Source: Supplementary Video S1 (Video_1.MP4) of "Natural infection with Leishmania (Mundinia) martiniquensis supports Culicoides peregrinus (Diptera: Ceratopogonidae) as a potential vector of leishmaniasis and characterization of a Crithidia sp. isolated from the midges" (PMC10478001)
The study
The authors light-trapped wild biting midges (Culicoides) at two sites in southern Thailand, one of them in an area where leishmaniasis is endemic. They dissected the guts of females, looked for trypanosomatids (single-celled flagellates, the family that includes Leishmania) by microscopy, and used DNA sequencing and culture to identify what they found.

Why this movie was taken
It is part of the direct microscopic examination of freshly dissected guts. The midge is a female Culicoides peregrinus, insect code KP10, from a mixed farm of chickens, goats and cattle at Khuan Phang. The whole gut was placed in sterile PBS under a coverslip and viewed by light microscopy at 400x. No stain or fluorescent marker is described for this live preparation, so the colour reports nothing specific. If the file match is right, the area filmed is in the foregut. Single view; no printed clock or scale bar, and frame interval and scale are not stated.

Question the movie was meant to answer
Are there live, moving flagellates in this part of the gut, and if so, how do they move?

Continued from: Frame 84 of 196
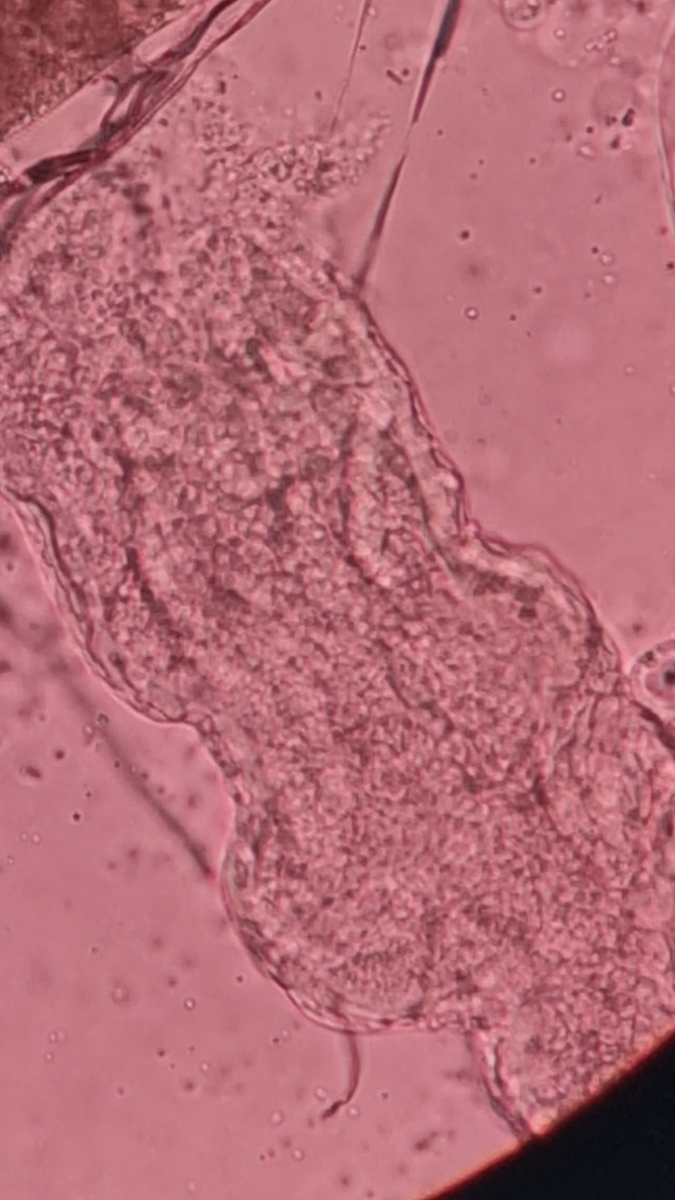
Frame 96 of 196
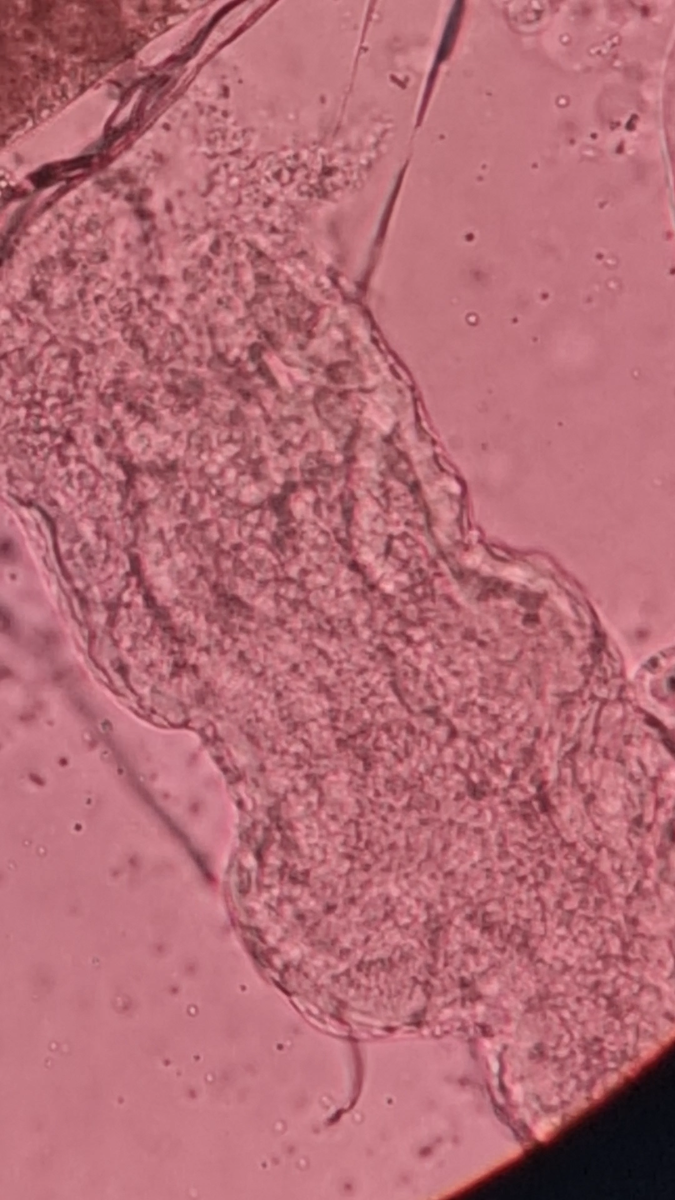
The gut stays slack, and movement remains limited to small pockets of its contents. In the pocket farther from the pale fold, a small bright spot and the dark grains around it change from frame to frame, and the one beside the fold keeps altering its mottle. Neither pocket gains or loses material visibly, so whatever moves there is shut in. Beyond the last constriction, the short, dark bodies keep their places and the segment is now almost as quiet as the gut around it.

The comb-like patch in the neighbouring lobe stays fixed beside the wall. Its elements vary slightly in sharpness, but the plain gut near it sharpens and softens at the same frames, so this is focus or compression and not swaying. Attached flagellates that are nearly motionless, cuticular spines and muscle striations all still fit. No free swimmer is visible in the saline, where specks only wander.

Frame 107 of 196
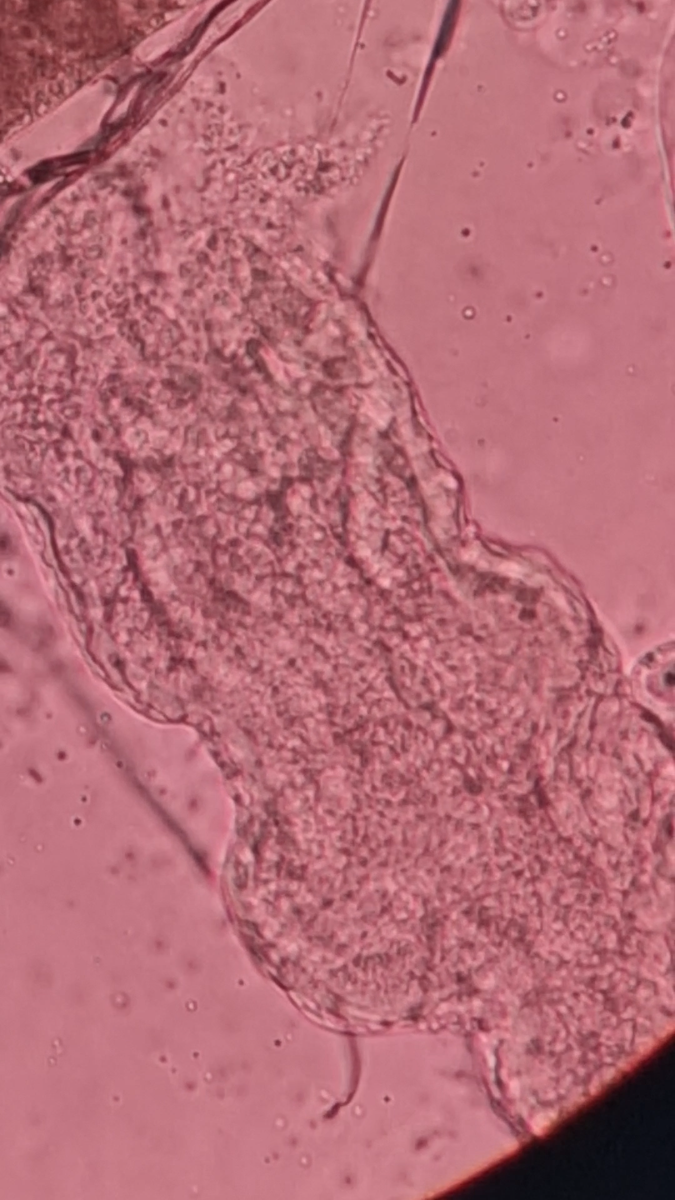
The packed bodies near the place where the side wall fades from view include contents that truly move. Inside a rounded pocket there, curved dark lines change position from frame to frame, and a smaller spot nearer the frayed end is equally restless, while the nearby folds hold still. A focus change would alter the neighbours too, so the contents themselves must be shifting. In the pocket between the folds farther from the pale one, a thin dark line lies slantwise around frames 98-104 and then breaks up.

What drives this is unresolved. Living flagellates turning in small spaces would fit, but grains jiggling in fluid inside swollen cells would too, and no flagellum or bending body can be followed. The pale fold, most of the rounded bodies and the loose clusters in the saline keep the same neighbours, as epithelium or passive residue would. The comb-like patch shows no sway, and no swimmer crosses the saline.

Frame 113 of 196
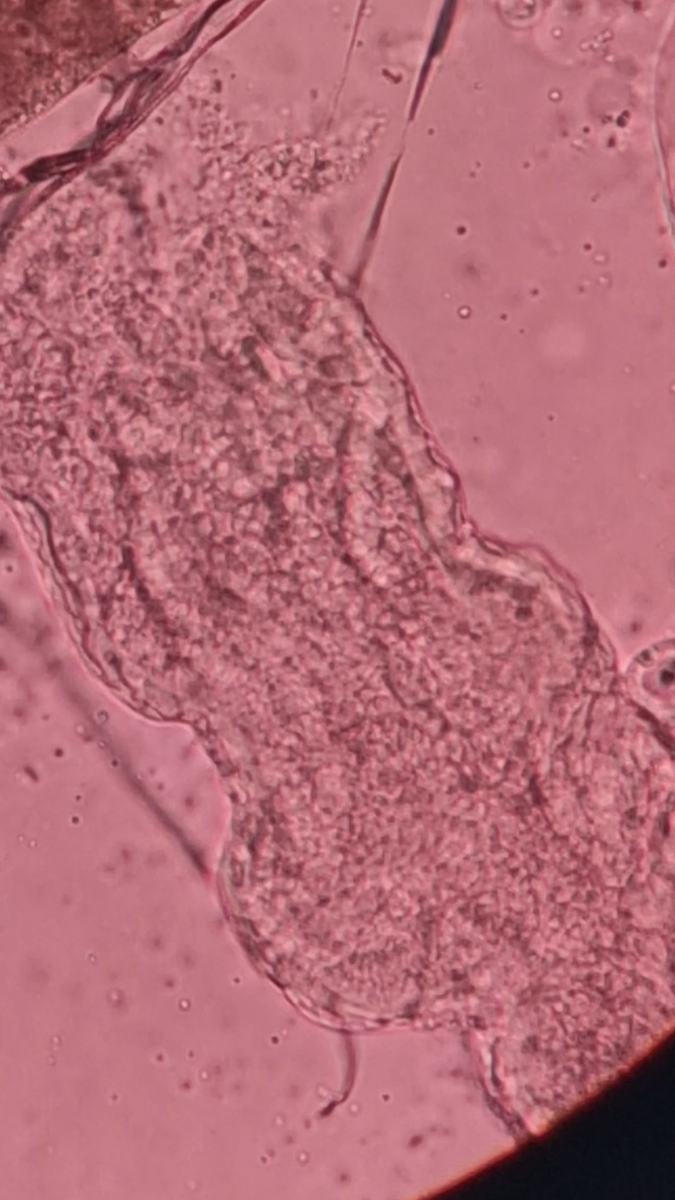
The pockets nearest the frayed end and between the folds keep stirring their contents, while the gut wall stays slack. In the pocket beside the pale fold, the interior breaks into dark and bright grains whose pattern changes between successive frames. A smaller patch in the farther lobe is also restless. These spaces lie well apart, so either flagellates occupy several of them, or fluid-filled spaces with loose granules are common in this gut.

The segment beyond the last constriction darkens and coarsens over the interval. By its end the bodies lie in nearly the same pattern as at frame 72, during the previous darkening, again with the view shifted far to one side. Repeating so exactly means that nothing has been gathered or packed; the segment is being seen differently at the edge of the field. It gives no support for flagellar activity. The comb-like patch keeps its place and row order, and no swimmer appears in the saline.

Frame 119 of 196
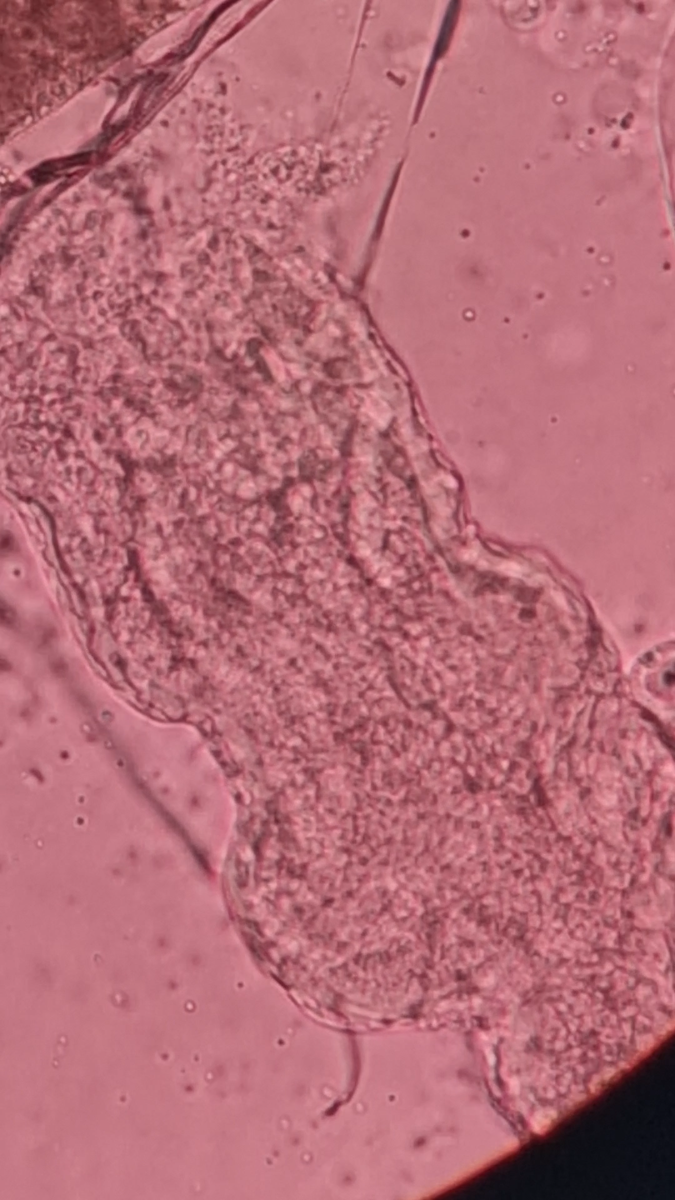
The rounded pocket near the place where the side wall fades from view is especially active. Dark lines inside it change shape from frame to frame, by about seven times more than the surrounding gut, and its outline stays fixed. Its contents are therefore mobile in their own right. Flagellates curling in a tight space would fit; so would granules jostled by thermal motion in a swollen cell.

Beyond the last constriction, the dark crowd pales and loosens again. By the end the bodies are back in nearly the pattern they had at frame 105, so the reversal is one of contrast at the edge of the field and not of packing.

The rest of the gut is slack. The pale fold, the rounded bodies around it and the loose clusters in the saline keep the same neighbours, as passive residue or epithelium held together would. The specks in the saline wander separately, and none swims.

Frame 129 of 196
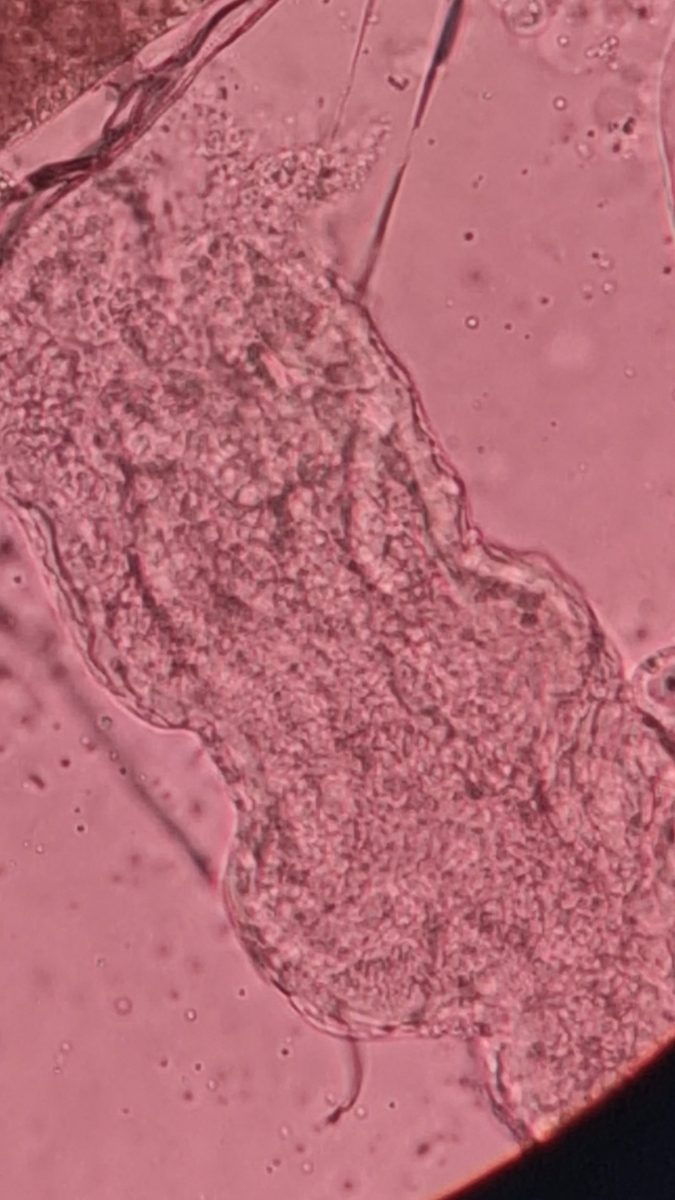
The gut stays slack, and the segment beyond the last constriction is steady: its short, dark bodies keep the same places throughout. The pockets do not settle. In the one beside the pale fold, several bright grains become distinct within the rounded outline and shift past one another. In its neighbour, dark lines come and go between bodies that hold still. A space of unchanging size with freely moving contents could be a cluster of live flagellates, or a swollen gut cell whose granules dance in fluid. The grains look rounded here more than slender, which leans slightly toward granules, but they are too small to be sure.

The comb-like patch in the neighbouring lobe keeps its row order and place. Its elements sharpen together, and the plain gut beside it sharpens at the same frames, so this is a small focus change across a fixed array. Attached flagellates that barely move, cuticular spines and muscle striations all remain possible. No swimmer enters the saline.

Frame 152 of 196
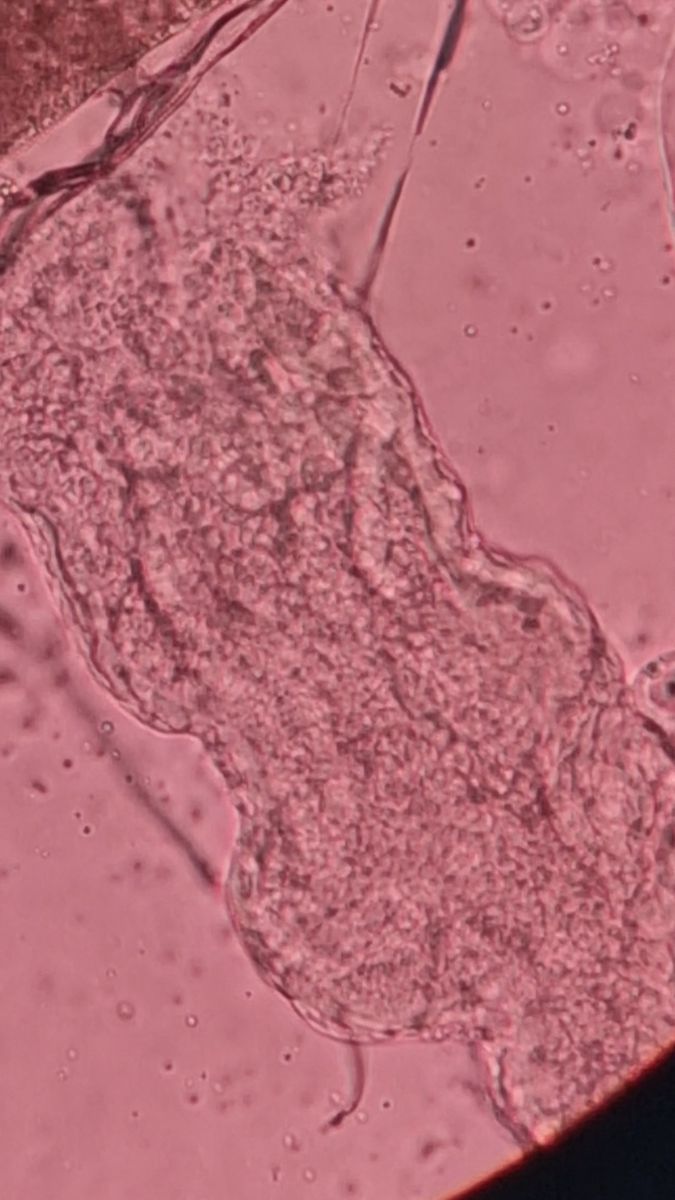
The contents of the pockets move throughout this longer interval, while the gut around them stays slack. In the pocket beside the pale fold, several bright grains circulate inside a rounded outline, changing neighbours between successive frames without leaving. The pocket where the side wall fades from view also keeps rearranging, so the softening and sharpening seen there is not only focus. Loose granules in a fluid-filled cell or vacuole would do this by thermal motion alone; round, crowded flagellates in a small space could as well.

At the frayed end, the pale fold, the rounded bodies and the loose grain clusters keep the same neighbours, as cells held together in epithelium or passive residue would.

In the farther lobe, the comb-like patch sharpens and softens in step with the plain gut beside it, so its elements are not swaying. Beyond the last constriction, the bodies keep their places. No swimmer enters the saline, where specks drift apart in different directions.

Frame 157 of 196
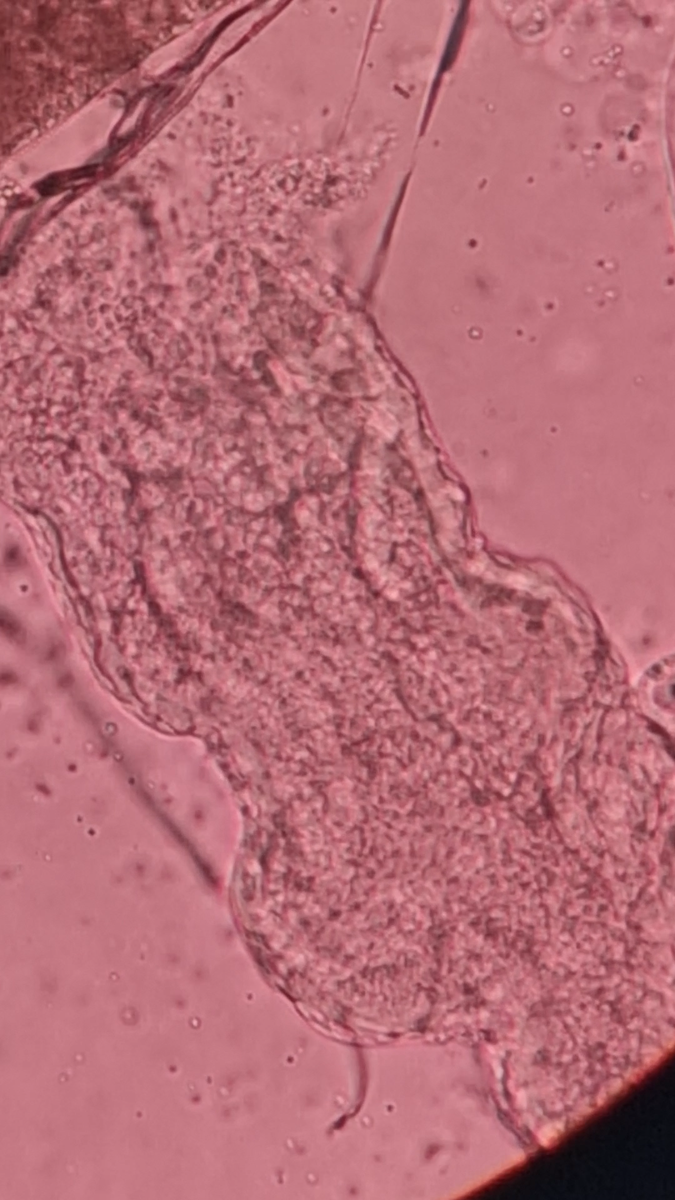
The gut stays slack over these few frames, and the pocket beside the pale fold is quieter than usual, though its contents and those of its neighbour still shift more than the gut around them. So brief a lull is expected whether the motion comes from flagellates or from thermal jiggling. Beyond the last constriction, the short, dark bodies hold the same arrangement.

In the neighbouring lobe, the comb-like patch varies slightly in sharpness while its rows keep their order and place, and the plain gut beside it varies with it. The row order suits any fixed array: flagellates anchored by their flagella, cuticular spines or muscle striations. In a living attached population, beating might move the cell bodies too little to resolve here, but that remains a guess. No swimmer crosses the saline.

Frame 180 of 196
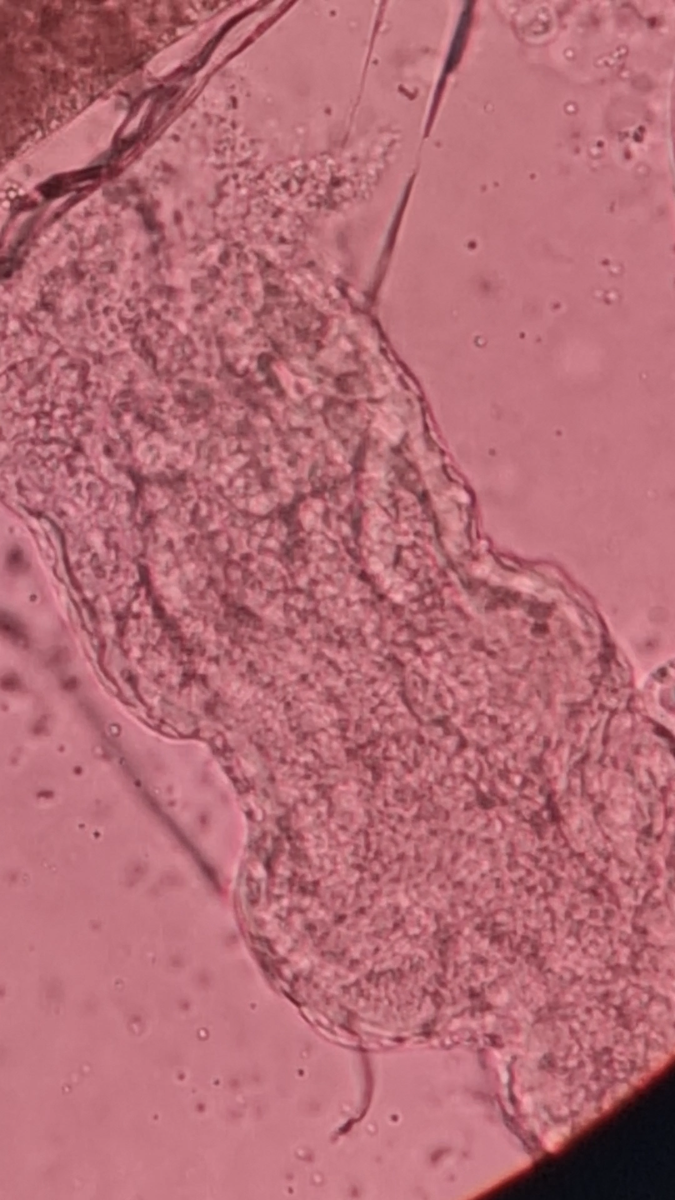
The same pockets stay restless through this longer interval, and no new ones join them. Beside the pale fold, bright grains and dark lines keep exchanging places inside the rounded outline. Where the side wall fades from view, one rounded pocket still rearranges, while the packed bodies around it hold their positions beside an unmoving fold. Motion so persistent and so confined fits either flagellates trapped in small spaces or granules in fluid. Cells held together in epithelium best explain the quiet material between them.

Beyond the last constriction, the short, dark bodies keep their places, and the comb-like patch stays fixed beside its wall.

In the saline, the isolated specks have spread in different directions, typically by a distance similar to their own width, with no shared drift. Their displacement grows slowly with time, as thermal wandering does, and none wriggles or swims. Free flagellates in the saline would have crossed the field in straighter, longer paths.

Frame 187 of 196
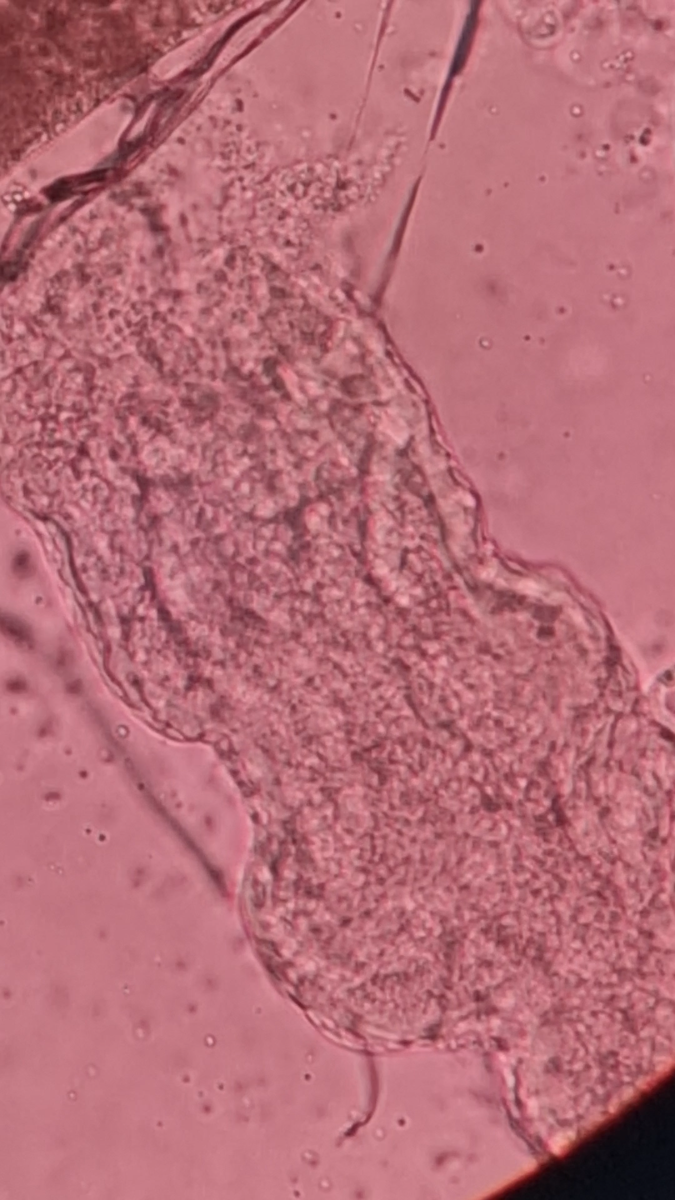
The pocket farther from the pale fold becomes very active again. Around frames 182-186 it shows close-set dark and pale stripes, which collapse into a single bright spot by frame 187, all within borders that do not move. Slender flagellates lying side by side and then turning end-on could look like this. Grains moving through focus could too, and no stripe can be followed as one body.

At the frayed end, a small group of dark-rimmed bodies, the pale fold beside it and the loose clusters in the saline keep the same neighbours. Beating flagellates among these bodies should nudge some of them out of step, so cells held in epithelium, or passive residue, remain the better explanation for most of this end.

The specks outside the gut still wander separately by a fraction of their width, and none swims. The comb-like patch and the bodies beyond the last constriction keep their places.

